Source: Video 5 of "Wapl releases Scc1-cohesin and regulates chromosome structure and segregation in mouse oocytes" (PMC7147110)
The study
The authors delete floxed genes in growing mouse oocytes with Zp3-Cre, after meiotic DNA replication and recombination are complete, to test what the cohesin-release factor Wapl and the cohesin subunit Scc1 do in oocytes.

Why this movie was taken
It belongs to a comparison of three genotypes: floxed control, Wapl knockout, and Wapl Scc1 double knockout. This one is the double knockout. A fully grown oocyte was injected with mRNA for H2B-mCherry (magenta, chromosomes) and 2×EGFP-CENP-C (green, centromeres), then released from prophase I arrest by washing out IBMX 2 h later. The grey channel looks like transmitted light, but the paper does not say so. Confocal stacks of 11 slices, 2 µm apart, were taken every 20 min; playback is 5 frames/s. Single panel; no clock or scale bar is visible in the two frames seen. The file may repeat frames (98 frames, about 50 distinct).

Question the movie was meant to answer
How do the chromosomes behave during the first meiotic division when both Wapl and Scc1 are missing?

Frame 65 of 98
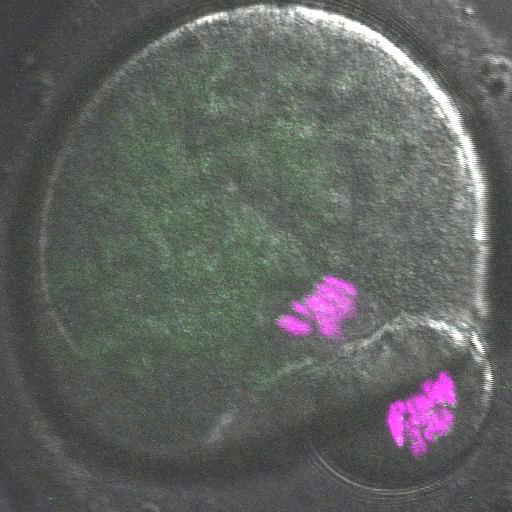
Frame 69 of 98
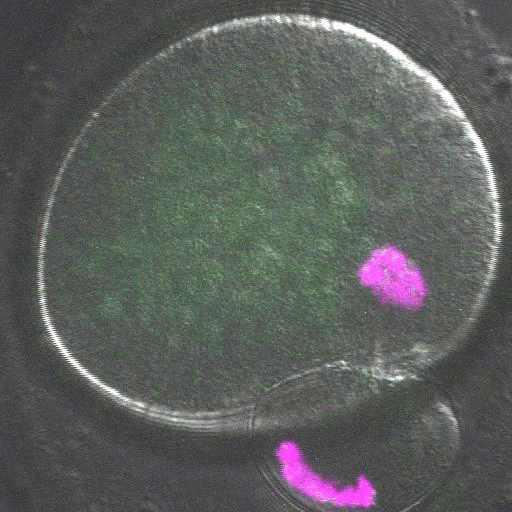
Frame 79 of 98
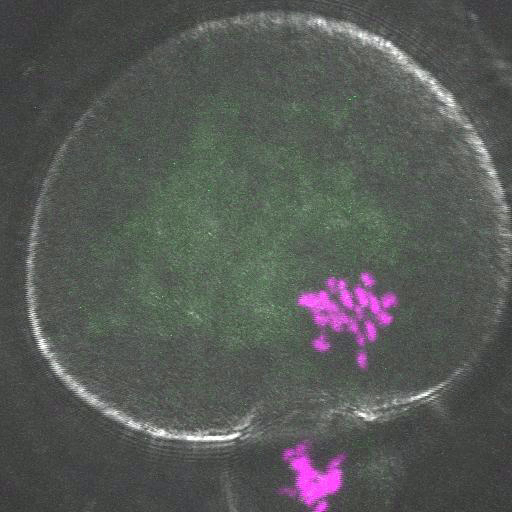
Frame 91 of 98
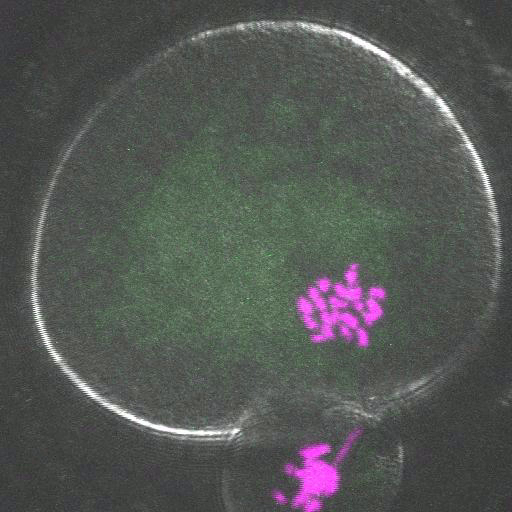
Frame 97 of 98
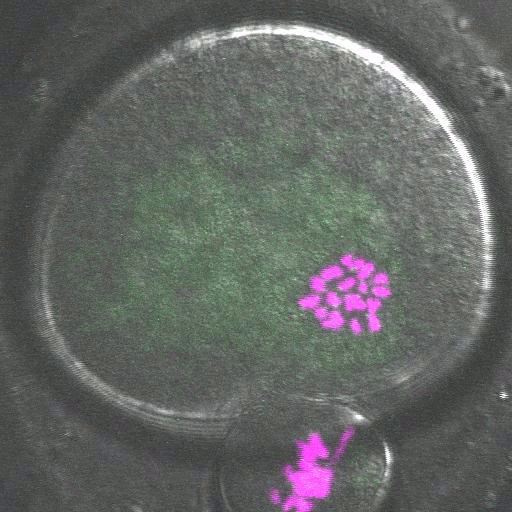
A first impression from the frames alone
A late straight chromatin strand points at the neck, following a file and then a single stray chromosome on the oocyte side. The strand is not seen before frame 83, then stays straight and nearly constant in length for hours while the chromatin it comes from changes shape. In frames 77-79 a file of oocyte chromosomes reaches toward the same neck, and in frame 83 one chromosome stands off on that side as the strand is present; it rejoins the group afterwards. Inference: the two events may be linked. A very thin DNA thread or surviving midzone microtubules could join a stray oocyte chromosome to one in the polar body, so that recapture of the former stretches the latter. A straight, lasting shape suggests an anchored end under tension. No visible link crosses the neck, and the stray body is not exactly in line with the strand, so coincidence remains likely. Late onset argues against an ordinary anaphase bridge.

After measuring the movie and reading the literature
Late chromatin strand reaches towards polar-body neck
In one mouse egg, more than two hours after the chromosomes parted, a strip of chromatin in the discarded polar body was drawn out towards the neck joining the two cells and stayed there, with no visible DNA crossing the neck.

The late strand is real, but it is one event in one oocyte, and its cause was not tested: no tubulin, midbody or ultrafine-bridge marker was imaged and the original stacks are not available.

After a first division that looks clean (anaphase at frame 65, empty gap afterwards), a stub grows from the polar-body chromatin at 79, is a clear strand at 81 and nearly full length at 83. The first reader's onset is two time points late. It then stays straight and 35-49 px long to frame 97, 140 min, with its tip 10-17 px short of the bright patch taken as the neck. Its H2B signal is 0.6-2.6 times that of isolated bodies, so it could be one chromosome, two, or part of one.

The proposed link to the oocyte side has one point in favour: oocyte chromatin comes closest to the neck at 77 and withdraws while the strand grows. Against it, no path of H2B crosses the gap in 12 of 12 time points. Synthetic threads a fifth as bright as the strand would have been found, fainter ones perhaps not, and the measure missed one of twelve time points of Video 6's real bridge. The strand's line misses the nearest oocyte chromatin in 9 of 9 time points, its length does not follow the later retreat, and the frame-83 stray comes too late. A histone-free thread is not excluded.

Of five other movies, only Video 3 (Wapl knockout) has something loosely similar: a late, long, curved polar-body strand reaching the border, with no visible oocyte partner. Videos 1, 2 and 4 show none, with polar bodies partly out of view in 1 and 4, and Video 6 has an ordinary bridge. No second double knockout exists here, so nothing can be said about genotype.

My best guess, about 40%, is that polar-body chromatin was pulled to and held at the polar-body side of the neck, perhaps by midbody microtubules, whose arms are reported to persist into metaphase II (PMC10654508). A hidden thread, a change of focus and cortical drawing-out each remain possible.

The source paper calls the movie normal; its stills end at 11:00, before the strand, and its scoring, including Review figure 1, concerns anaphase only. Nine searches found no such strand described. Fine z-stacks with tubulin and PICH labels, and scoring of late polar bodies across genotypes, would decide it.

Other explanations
1. Thread linking an oocyte and a polar-body chromosome (first reader's idea), invisible to H2B; ~20%. For: oocyte chromatin nearest the neck at 77 (27 px), then retreat 27-46-63 px as the strand grows 0-15-39 px. Against: one event, about four points; no H2B path in 12 of 12 time points (thin or histone-free threads not excluded); alignment off by 32-59 px in 9 of 9; length does not follow the later retreat; frame-83 stray comes after most growth. A link that broke after 83 is not excluded.
2. Rotation or focus bringing an older strand into view; ~20%. For: slices span only ~20 um, the polar-body mass changes outline over 69-79, the files are single projections or planes. Against: stub-to-strand growth over three successive time points, then stability. Not testable without z-stacks.
3. Drawing out by polar-body cortex or degeneration; ~15%. For: V3's curved strand, V1's scattering chromosomes. Against: straight, with stable tip.
4. Late-visible ordinary anaphase bridge; ~5%. Against: gap empty at 67-77; paper scores none in 26 double knockouts.

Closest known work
Nearest opened: PMC7147110 (source; passages and figures opened): same movie, and Wapl-knockout bridges that span the midzone at anaphase. Left as new: one late, one-sided strand in the polar body of a double knockout after an apparently clean anaphase.
PMC10654508 (passages opened): mouse meiotic midbody, arms and CHMP4B persisting at metaphase II, remnant held between egg and polar body. Gives a possible anchor; the passages read describe no chromatin pulled to it.
Not opened, abstracts or openings only: PMC3179692 (chromosomes induce spindle and cortical actomyosin in mouse eggs); PMC2631148, PMC4207608 (threads in Drosophila meiosis, other stage and organism); PMC4855533, PMC5820297 (chromatin trapped in the bridge of dividing cells; here none is seen to cross).
Nine searches gave no report of a late polar-body strand pointing at the neck; they cover titles and abstracts of open papers only.

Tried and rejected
Onset at 83: rejected, stub at 79. H2B link across the neck: none found; sensitivity checked with synthetic threads and V6. The same kind of path score is strongly positive for the V6 bridge in 11 of 12 time points 63-85 (31-61), but fails at 65 (-0.5), and is weak at 87-89 (4-5) where a bridge is partly visible, so it can miss a crooked or fading bridge. Strand length following the oocyte's later retreat: rejected. Transmitted-light fibre at 91: not convincing. CENP-C on the strand: not resolvable. Automatic neck position before 75: unreliable, not used. Region-based width is contaminated by the mass; row-wise fit used. 'One chromosome's worth' was narrowed because the brightness ratio spans 0.6-2.6.

